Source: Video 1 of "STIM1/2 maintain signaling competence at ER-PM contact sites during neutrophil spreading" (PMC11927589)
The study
The authors take neutrophils from mouse bone marrow, let them settle on coated glass, film calcium, cell shape and actin, and test what the endoplasmic reticulum proteins Stim1 and Stim2 do in these processes.

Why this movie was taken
It is part of the basic description of the calcium reporter in cells with normal Stim1/2. The neutrophils are purified from a Cebpa-cre;Salsa6f mouse, in which myeloid cells express Salsa6f, a cytosolic probe joining GCaMP6f (green, brighter when calcium rises) to tdTomato (red, insensitive to calcium, the reference). Cells are plated on weakly adhesive poly-L-lysine, with no chemoattractant added. Single panel: transmitted-light DIC image (grey) overlaid with green and red epifluorescence, 63x magnification. One frame per second; the printed clock (min:s) runs from 00:00 to 04:50. Scale bar 10 µm.

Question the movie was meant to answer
Does cytosolic calcium change in neutrophils resting on this coating without added stimulus, and if so when, in which cells, and alongside what changes in cell shape or position?

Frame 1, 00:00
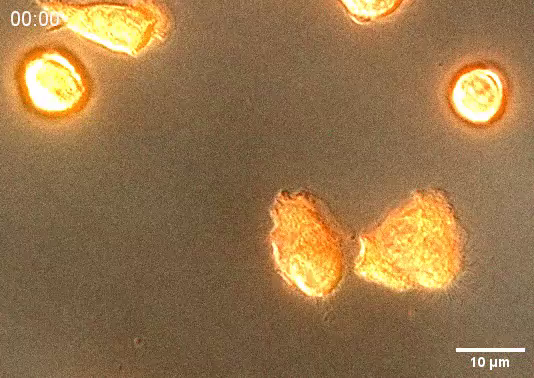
These mouse neutrophils have settled on poly-L-lysine and sit at different stages of attachment, so they form a mixed starting population. Two are still compact and round, about 8-9 µm across. Near the centre, two others have flattened to roughly 15 µm in their long dimension, with irregular margins and fine fringes that are probably thin protrusions or retraction fibres. A fifth cell at the field edge is elongated, and a sixth lies mostly outside the field, showing only a smooth rounded margin.

Neutrophils normally keep cytosolic calcium near 100 nM. Signals from receptors or adhesion can open IP3 receptors and release calcium from the endoplasmic reticulum. Stim1 and Stim2 sense the emptied store and open Orai channels in the plasma membrane, and the incoming calcium can influence actin, adhesion and spreading. Poly-L-lysine holds cells mainly by charge, and no chemoattractant is present, so the movie tests whether calcium rises anyway, and whether it does so with shape change.

In Salsa6f, GCaMP6f reports calcium against the steady tdTomato reference. No cell has an evident GCaMP6f-dominated signal now, which fits resting calcium, though one frame cannot establish a baseline. The round cells look brightest, but their thickness stacks more probe and refracts more light, so brightness alone does not mean high calcium.

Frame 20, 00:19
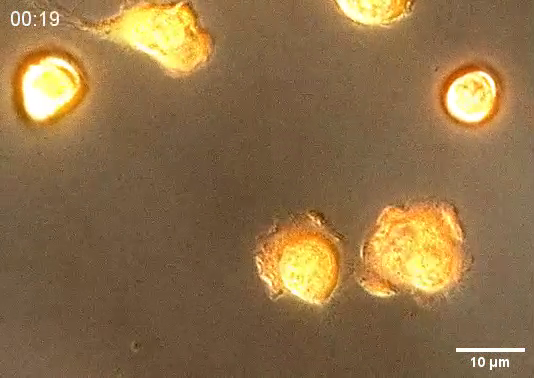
The neutrophils are generating brief calcium transients without added chemoattractant, and each cell largely keeps its own timing. The right central cell is flooded by GCaMP6f signal at 00:03, is back near its starting level by 00:07, and fires again at 00:16 before falling by 00:19. The elongated cell also rises at 00:03, but falls within a second and rises again at 00:06, when the left central cell brightens modestly. The cell mostly outside the field rises once, more slowly, from 00:12 to 00:18 with a peak at 00:14, while its margin stays smooth. The compact cell on the right stays quiet, which argues against an illumination flash. Such spikes probably combine IP3-receptor release with Orai entry, then clearance by SERCA and plasma-membrane pumps; this movie cannot separate those sources.

The active cells are also remodelling. The elongated cell advances a broad front by roughly 7 µm, drawing out a thin tail, while the central pair extend ruffled margins, probably driven by actin. Reshaping continues between spikes, so calcium and motility coincide here without a clear one-to-one link.

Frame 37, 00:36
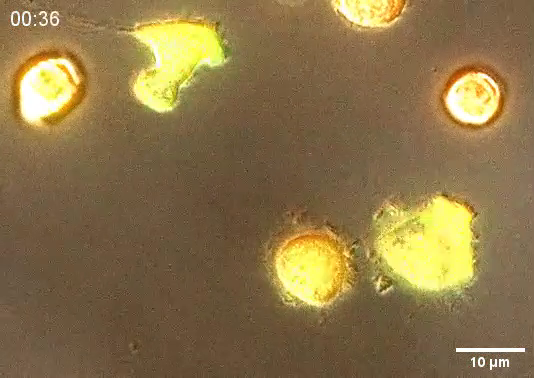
The spreading neutrophils fire in bursts of short spikes, each cell at its own pace. The elongated cell spikes at 00:28, 00:30, 00:33 and 00:36, each lasting about 1-2 s with a fall back in between. Its calcium is therefore not held high; a store that refills within 2-3 s, with or without Orai entry, could produce such a train. The right central cell floods at 00:21, 00:28 and 00:36, each mostly cleared within a few seconds. Its left neighbour peaks separately at 00:24 and gives a weaker rise at 00:35-00:36, overlapping the right cell's flood. The overlaps at 00:28 and 00:36 could be chance among such frequent spikers.

The elongated cell also splits its front, pushing out a side lobe by about 5 µm while its thin tail persists. The lobe is already emerging at 00:22, before the burst, so the burst probably did not start it, though calcium may support its growth. The central pair pull in parts of their ruffled margins, leaving fringes that are probably retraction fibres. The compact cells show no clear transient, so activity still tracks with spreading.

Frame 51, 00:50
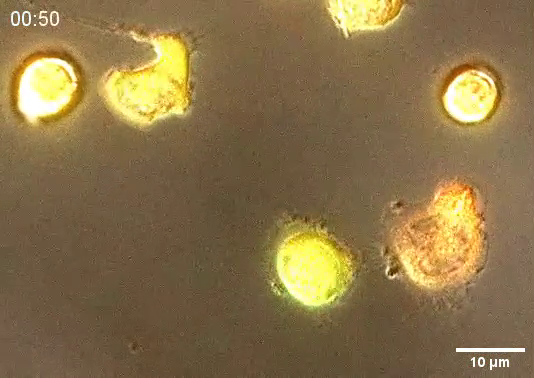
The elongated neutrophil is repolarising: its side lobe becomes the new front as the old one withdraws. The lobe widens and advances about 4 µm, while the old front pulls back about 5 µm, leaving fringes that are probably retraction fibres. This fits protrusive actin building in the lobe and contraction at the old edge, though neither is labelled. Its last burst spike is over by 00:37. GCaMP6f signal rises modestly at 00:41 and again from 00:48, but is low while the lobe broadens at 00:42-00:47, so growth does not require high calcium.

The central pair have swapped states. The right cell clears its spike by 00:40 and stays quiet, yet pushes out a rounded bulge of about 2 µm. The left cell floods at 00:44, drops at 00:45, floods again at 00:46-00:47 and then eases onto a weaker shoulder, its strongest response so far, as a small side protrusion shrinks back.

The right compact cell now fires too: its signal rises at 00:46-00:47 and falls by 00:48, together with the cell mostly outside the field. The left compact cell stays quiet and the surroundings change much less, so this is probably real calcium entry or release. A round cell can therefore signal without visible spreading.

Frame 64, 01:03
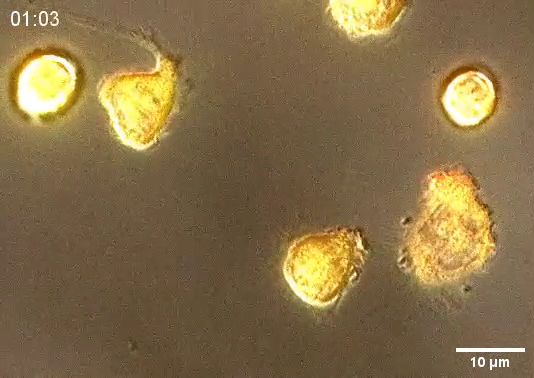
The central neutrophils now flood together for the first time; their only earlier overlap, at 00:36, was weak in the left cell. Both are low at 00:54 and full of GCaMP6f signal at 00:56, the left one more strongly than before. The elongated and compact cells do not brighten with them, so a lamp flash is unlikely. A local signal could link the neighbours, as when clustered neutrophils relay calcium signals by releasing ATP at wounds [PMC7372224], but chance overlap of two frequent spikers is just as plausible.

Their recoveries differ. The left cell has mostly cleared by 00:59, while the right one falls partway, rises again at 01:01 and is low by 01:03. The left cell's ruffle, on the side facing its neighbour, is already forming at 00:52-00:54, between transients, so the 00:56 spike did not start it. The right cell's bulge broadens into a ruffled lobe, advancing about 2 µm.

The elongated cell completes its turn while firing short spikes at 00:53, 00:55 and 00:57, low in the seconds between. Its new front advances 3-4 µm as the old front narrows into a tail, probably through actomyosin contraction. The turn began before this series, so the spikes accompany it rather than start it.

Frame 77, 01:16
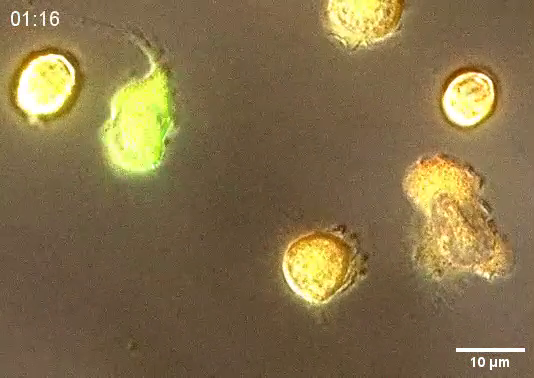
The elongated neutrophil advances through a series of calcium spikes rather than ahead of one. GCaMP6f signal floods the whole cell at 01:08, 01:11 and 01:16, after a weaker rise at 01:06, and is low again within 1-3 s each time. Meanwhile the body moves 3-4 µm away from the tail, the old shoulder smooths in, and a thin veil spreads at the new front by 01:14, in the low period between two floods. The veil therefore grows while calcium is low, but earlier spikes could have primed it, so the order does not settle cause. The upstroke at 01:16 takes about 1 s and reaches the tail base, yet the tail is still attached.

The right central cell gives two weaker whole-cell pulses, at 01:07 and 01:12, low between and after. Its lobe widens from about 7 to 11 µm across these pulses and the low periods, while a waist forms behind it and the opposite end pushes out about 2 µm, as if two fronts compete.

The left central cell stays quiet and partly withdraws its ruffle, weakening the case for coupling to its neighbour. The compact cells remain quiet. The cell mostly outside the field pulses weakly at 01:07 as its margin starts to ruffle.

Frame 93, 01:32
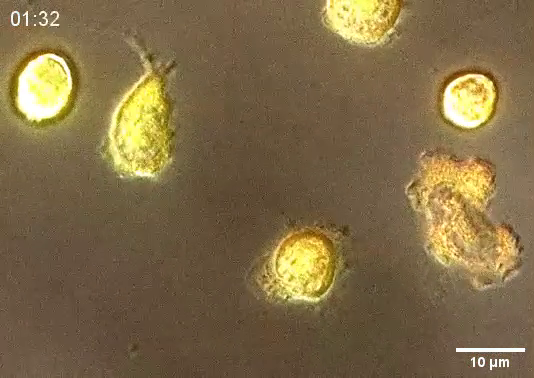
The neutrophils return to firing one at a time, and most spikes clear within about 1-2 s. The elongated cell is low by 01:17; the left central cell then floods alone at 01:19 and has mostly cleared a second later. The elongated cell floods again at 01:22, the right central cell at 01:26-01:27, and the elongated cell once more at 01:29. Neither central cell brightens with the other, which further weakens the case for coupling. The compact cells stay quiet.

The left central cell reverses its protrusive side: the ruffle facing its neighbour shrinks while a new one emerges opposite by 01:27, reaching about 4 µm by 01:32. It appears several seconds after the 01:19 spike, with calcium low, so that spike could have primed actin assembly, but one sequence does not show cause.

The right central cell's lobe is already widening by 01:24, before its spike, and its opposite end also extends, so its two fronts still compete. The elongated cell barely advances despite two floods; its tail thins and frays but remains attached, so a spike does not guarantee movement or release.

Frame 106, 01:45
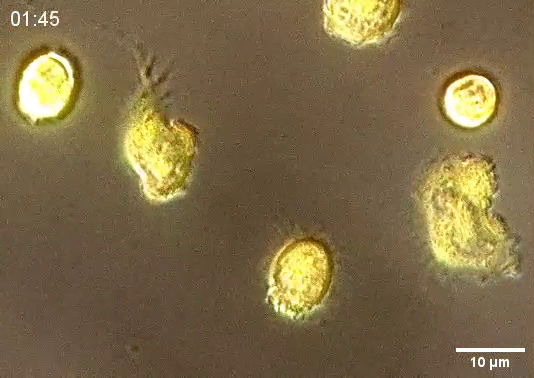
The elongated neutrophil turns its front again, and its new protrusion forms before calcium floods the cell. A faint veil appears at one corner of the front at about 01:34-01:35, with GCaMP6f signal only marginally raised at 01:34, and grows into a lobe between 01:36 and 01:38 while the signal is low. The whole-cell flood comes at 01:39 and is gone by 01:40. It therefore did not start the lobe, although it could influence what follows: a side ruffle curls up by 01:45 without another flood. The body advances about 3-4 µm, leaving a frayed but still attached tail, and the old front indents, probably by contraction.

The left central cell sweeps its ruffle around its margin, and its body lengthens toward it without a flood, so protrusions can relocate between spikes.

The right central cell stays low until 01:38 while its ragged ends withdraw. One side of its waist has already filled by 01:39, as calcium begins to rise; it floods at 01:40 and again at 01:44, and the cell continues to consolidate. Those floods did not start the consolidation but may sustain it. The compact cells remain quiet.

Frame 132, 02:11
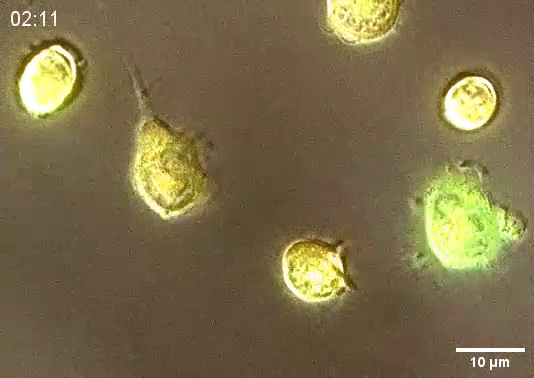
The elongated neutrophil mixes brief spikes with a weak, slower calcium rise while two protrusions compete. GCaMP6f signal jumps at 01:46 and 01:54, each falling within about a second, and a low shoulder follows from about 01:57 to 02:07 before the signal settles by 02:08. The shoulder could be Orai entry or small releases that merge. During this period the side ruffle is drawn into a horn and the margin between it and the front straightens, as if under tension. The horn shrinks as calcium falls, and the front advances about 2-3 µm. The frayed tail gathers into one thin strand whose far end has moved up toward the body, so part of it has released.

The left central cell floods at 01:50. Its old ruffle then shrinks, it is round by 02:02, and a new ruffle faces its neighbour by 02:07, with no further flood. That flood was followed first by retraction, and the new ruffle came about 15 s later.

The right central cell pulses at 01:53-01:54, withdraws its upper lobe, leaving ragged fringes, and curls up a side ruffle while calcium is low. Its whole-cell flood at 02:11 follows both changes, so it did not start them. The compact cells show no clear transient.

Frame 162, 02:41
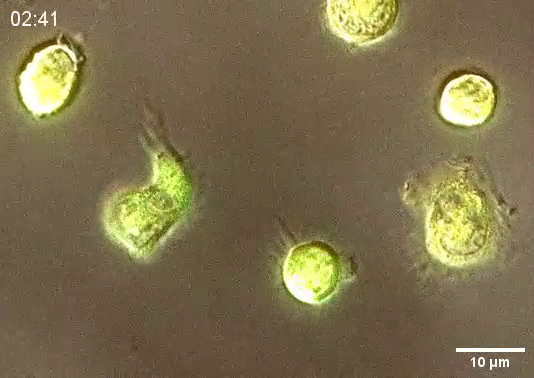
The elongated neutrophil makes a sharp turn, and its new front starts during a quiet period between calcium spikes. GCaMP6f signal floods the cell at 02:12, pulses at 02:15 and 02:21, then stays low for about 10 s. A side lobe forms in that gap, by about 02:30, and the next flood, at 02:33, comes after it. The front swings about 5-6 µm forward and sideways, the flank behind it indents, probably by actomyosin contraction, and the tail frays and shortens, suggesting partial release. Calcium climbs again at 02:41, more strongly in the neck than in the new front. Uneven thickness or movement between channel exposures could exaggerate that difference, but a high-calcium rear would fit contraction or detachment there.

The left central cell withdraws its ruffle and is nearly round by 02:36, leaving fine fibres. A small new protrusion stands out by 02:38-02:40, before calcium rises at 02:41, so that rise did not start it.

The right central cell clears its earlier flood by 02:16 and has mostly lost its side ruffle by 02:26. It floods again at 02:28-02:29 with weaker rises to 02:38, and a small new protrusion appears afterwards, so calcium could have primed it. The left compact cell also begins ruffling without a clear transient.

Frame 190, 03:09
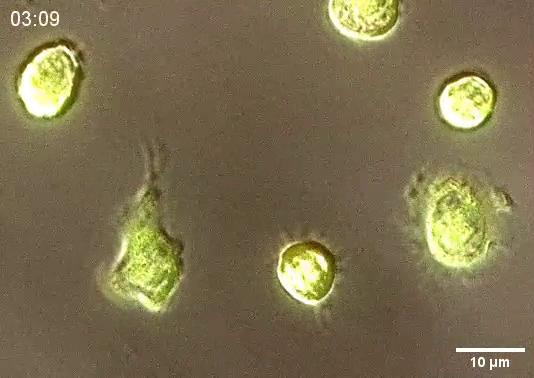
The elongated neutrophil turns its front once more while firing at short, fairly even intervals. GCaMP6f signal spikes at 02:44, 02:49, 02:55 and 03:00, about 5-6 s apart and each mostly gone within 1-2 s, and the last flood is the strongest. The neck that held the higher calcium at 02:41 has thinned by 02:46, which fits rear contraction but does not prove it. The front is stretched between two corners at 02:49-02:52. One corner grows into a lobe by 02:55-02:57 as the other withdraws, so the turn is under way before the 03:00 flood; the earlier spikes could still have contributed. Calcium then stays low, yet the lobe keeps ruffling and a thin veil spreads at its side by 03:09. The front gains about 7-8 µm overall, and the far end of the forked tail moves up about 5 µm, so the strands release in part while still trailing.

The left central cell clears its rise by 02:46, loses its protrusion and stays round, so that rise did not lead to spreading.

The right central cell enlarges its side protrusion while calcium is low and has largely withdrawn it by 03:02. Calcium rises from 03:03 to 03:06, after the retraction, so it did not start it. The compact cells show no clear transient.

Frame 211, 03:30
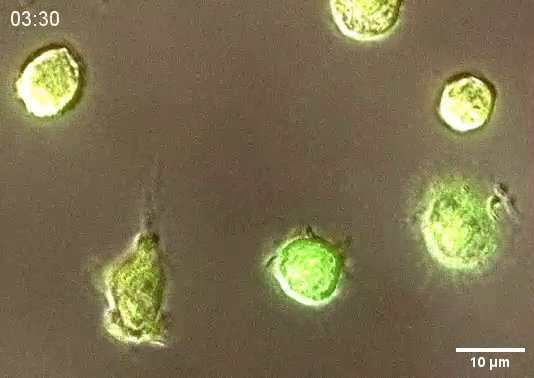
The central neutrophils are calcium-high together at 03:30, only their second strong coincidence. The right cell also fires at 03:12 without its left neighbour, so the overlap may still be chance, though a local signal such as ATP remains possible. The left cell has been quiet since 02:46 and loses some of its thick, refractile look by 03:26, then floods with GCaMP6f signal. Its slight flattening therefore starts before the flood and might help trigger it through new contact. The right cell builds a curled side ruffle as its 03:12 pulse declines over about 5 s, then has folded and thinned it by 03:30.

The elongated cell resolves another contest between fronts around a whole-cell flood. Its side veil grows into a lobe by 03:17, following a modest rise at 03:11-03:14, and the flood at 03:18 fills the lobe as well as the body, gone a second later. The lobe withdraws from 03:20 and the opposing corner takes over by 03:23. The flood came after the lobe had grown and just before it retracted, so it might have favoured contraction, though one sequence cannot show that. The new front gains about 5 µm, and the knob at the tail base follows by about 6-7 µm, probably pulled by rear actomyosin, while thin strands still trail behind. The compact cells remain quiet.

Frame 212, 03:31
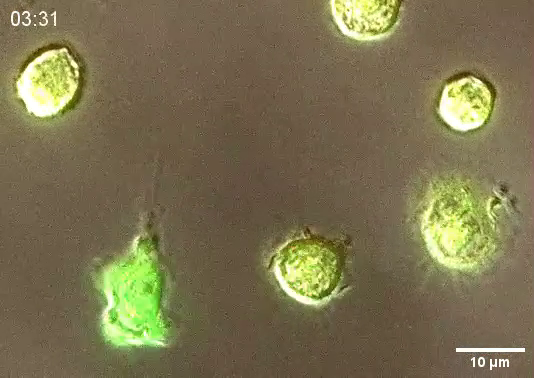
The elongated neutrophil fires as its left central neighbour switches off, and both changes occur within about 1 s. GCaMP6f signal is low in the elongated cell at 03:30 and fills its body and front by 03:31, with a weaker rise in the knob at the tail base. Such a fast, nearly cell-wide upstroke suggests regenerative IP3-receptor release, though Orai entry could contribute. Its front had taken over from 03:23 and barely moves now, so this flood did not start that advance; whether it helps free the still-attached tail remains open.

The left central cell has lost about three quarters of its rise and the right one about half, which again shows how quickly pumps and buffers can pull calcium down. The handover could reflect a diffusible signal, but around 01:16-01:19 the elongated cell led and the left central cell followed, so no consistent relay is evident. Opposite changes, with quiet compact cells, argue against a lamp flash.

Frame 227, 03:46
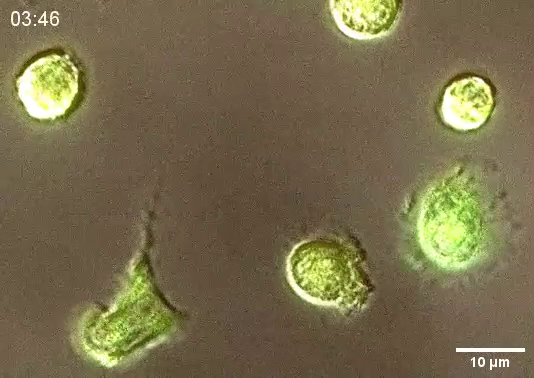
The elongated neutrophil starts two new protrusions in turn after its flood clears. GCaMP6f signal is low by 03:34, when a small corner already juts about 3 µm from one side of the front. This new edge follows the flood within 3 s, so calcium may have primed actin assembly. The corner stalls by 03:41 as the margin behind it straightens, as if under tension, and the opposite corner ruffles and grows into a lobe about 4 µm beyond the old edge, without another clear flood. The tail base tapers and follows by about 2 µm, but its strand stays attached.

The left central cell similarly ruffles several seconds after its 03:30 flood, pushing toward its neighbour while fibres at its opposite edge are lost. A weak pulse at 03:43 comes after this ruffle is already out. The delay resembles its 01:19-01:27 sequence, which keeps priming possible, although its 01:50 flood was followed by retraction and other protrusions started without a preceding flood.

The right central cell has withdrawn most of its side ruffle by 03:36, before pulsing at 03:38-03:39 and again at 03:45-03:46, low between. Its calcium therefore did not start that retraction. The compact cells remain quiet.

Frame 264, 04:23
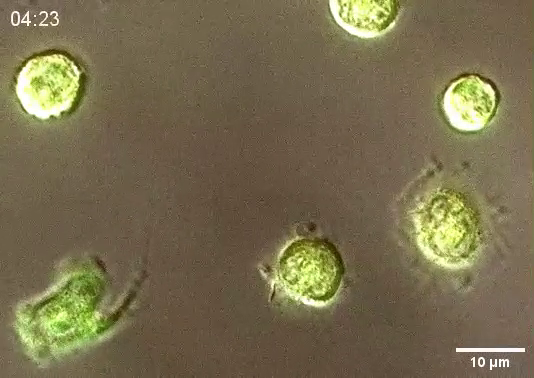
The elongated neutrophil reverses part of its polarity, building a new protrusion beside its own tail before calcium floods the cell. GCaMP6f signal is comparatively low at 03:52 as the tail base pinches into a knob. The knob is drawn in while the opposing corner withdraws by 03:58, around a weak rise at 03:56, which fits rear actomyosin contraction. A ruffle rises next to the tail by 04:04 and grows into a lobe by 04:08-04:11, still without a flood. The whole cell then floods at 04:14 and again, less strongly, at 04:18, and the signal stays modestly raised to 04:23. These floods therefore did not start the protrusion. The far edge also advances, about 8 µm overall, while a thinned strand still trails.

The left central cell keeps its ruffle until about 04:10, then rounds up by 04:17 with calcium low throughout, leaving small protrusions away from its neighbour. Retraction evidently needs no calcium spike.

The right central cell clears its 03:46 pulse by 03:52, rises weakly at 04:02 and 04:08 and floods alone at 04:10, low again by 04:16. Its thin fringe persists as the body compacts. The compact cells remain quiet.

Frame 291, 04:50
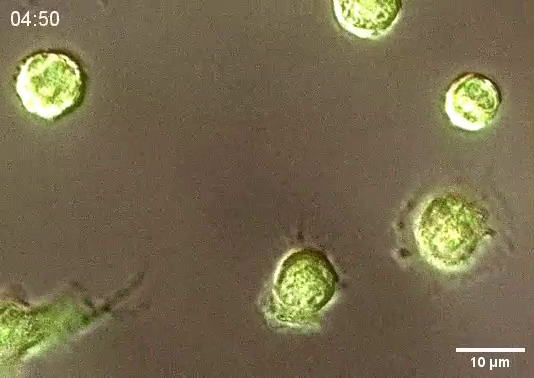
The elongated neutrophil resolves its split polarity in favour of the far front. GCaMP6f signal floods it once more at 04:30 and rises weakly at 04:37. The protrusion beside the tail is absorbed by about 04:41, so neither these rises nor the earlier floods secured it as a front. The body advances roughly 8 µm and partly leaves the field. The visible far end of the tail strand stays nearly put from about 04:31, so the rear stretches against a persistent adhesion.

The left central cell builds a ruffle by 04:26, away from its neighbour, before its calcium rises at 04:29-04:30. The ruffle then broadens and sweeps round the margin into a lobe about 4 µm long. The rise did not start the ruffle but could support its growth.

The right central cell rises at 04:28, clears by 04:32, rises again at 04:37, floods strongly at 04:41 and is low by 04:46. It is already rounding by 04:36, before that flood, and puts out only a small new protrusion.

Over the movie, spreading or motile neutrophils spike repeatedly without added stimulus, largely independently. The right compact cell gives one clear transient, at 00:46, and the left none. Calcium tracks with the active state, but individual protrusions often start before a flood or between floods.

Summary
Neutrophils settled on poly-L-lysine differed sharply in activity. Three spread or motile cells fired repeatedly: the right central cell about 25 times, the left central about 13, and the elongated cell most often, at least 25 clear rises. The compact cells were nearly silent: the right one fired clearly once (00:46-00:48), the left never. A partly visible cell fired at 00:12-00:18, 00:46 and 01:07. GCaMP6f signal usually filled a whole cell within about 1 s and fell by half within 1-2 s. The elongated cell often fired in trains (00:28-00:36, 02:44-03:00). Store release through IP3 receptors, Stim-dependent Orai entry and clearance by pumps probably shape these signals, but the movie does not separate them.

The elongated cell moved roughly 36 µm net by 03:30, repeatedly splitting and turning its front (00:22-00:50, 02:30, 03:17-03:23), while a thin tail trailed and released in stages. It built a protrusion beside that tail by 04:11, then absorbed it by about 04:41. The central pair ruffled and withdrew, and were rounder by the end. Actin assembly and rear actomyosin contraction are the likely drivers, although neither is labelled. Many protrusions began before a flood or between floods.

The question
The movie answers partly. Calcium does change without added stimulus: brief floods recur in the three active cells from 00:03 onward, mostly on separate schedules (01:50, 03:31, 04:10). The central pair flooded together at 00:56 and 03:30, but their spikes overlapped no more than expected by chance. Transients accompany ruffling, turning and migration, but no fixed order emerges. A lobe precedes the flood at 01:36-01:39 and 04:11-04:14, a ruffle follows one at 01:19-01:27, and retraction follows one at 01:50-02:02. Cause is therefore unresolved. The GCaMP6f-to-tdTomato balance drifts upward in all cells, possibly through tdTomato bleaching, so slow baseline changes cannot be judged. Few cells and 1 s sampling of 1-2 s spikes limit the timing and its generality.

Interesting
1. Firing and shape can separate. The right central cell keeps firing as it rounds (04:10, 04:41), the right compact cell fires once while round, and the partly visible cell ruffles after 01:07 without another clear rise. Yet the left central cell is silent while roundest (02:46-03:29) and fires after it flattens slightly. Firing may depend on adhesion history or activation as well as spread area. Confidence is low, with so few cells. Filming cells from first contact, with footprint imaging and integrin blockade, would test this.

2. The elongated cell fires in trains, with 2-3 s between spikes at 00:28-00:36 and 5-6 s at 02:44-03:00; one weak, slower shoulder appears at 01:57-02:07. Regenerative store release with rapid refilling could set the rhythm, and Orai entry could refill the store or make the shoulder. The trains are clear, but the mechanism is a guess. Faster imaging with IP3-receptor or Orai inhibition, calcium-free medium and Stim1/2 loss would separate them.

3. The tail releases in stages rather than with a single spike: its far end moves up between about 01:58 and 03:30, yet it survives many floods and its end stays nearly put at 04:31-04:50. A spike may therefore be insufficient for full release, though it could assist. Whether charge, integrins or weak rear contraction explains the persistence is unknown. Comparing coatings, and imaging the tail with myosin inhibition or local calcium uncaging, would test this.

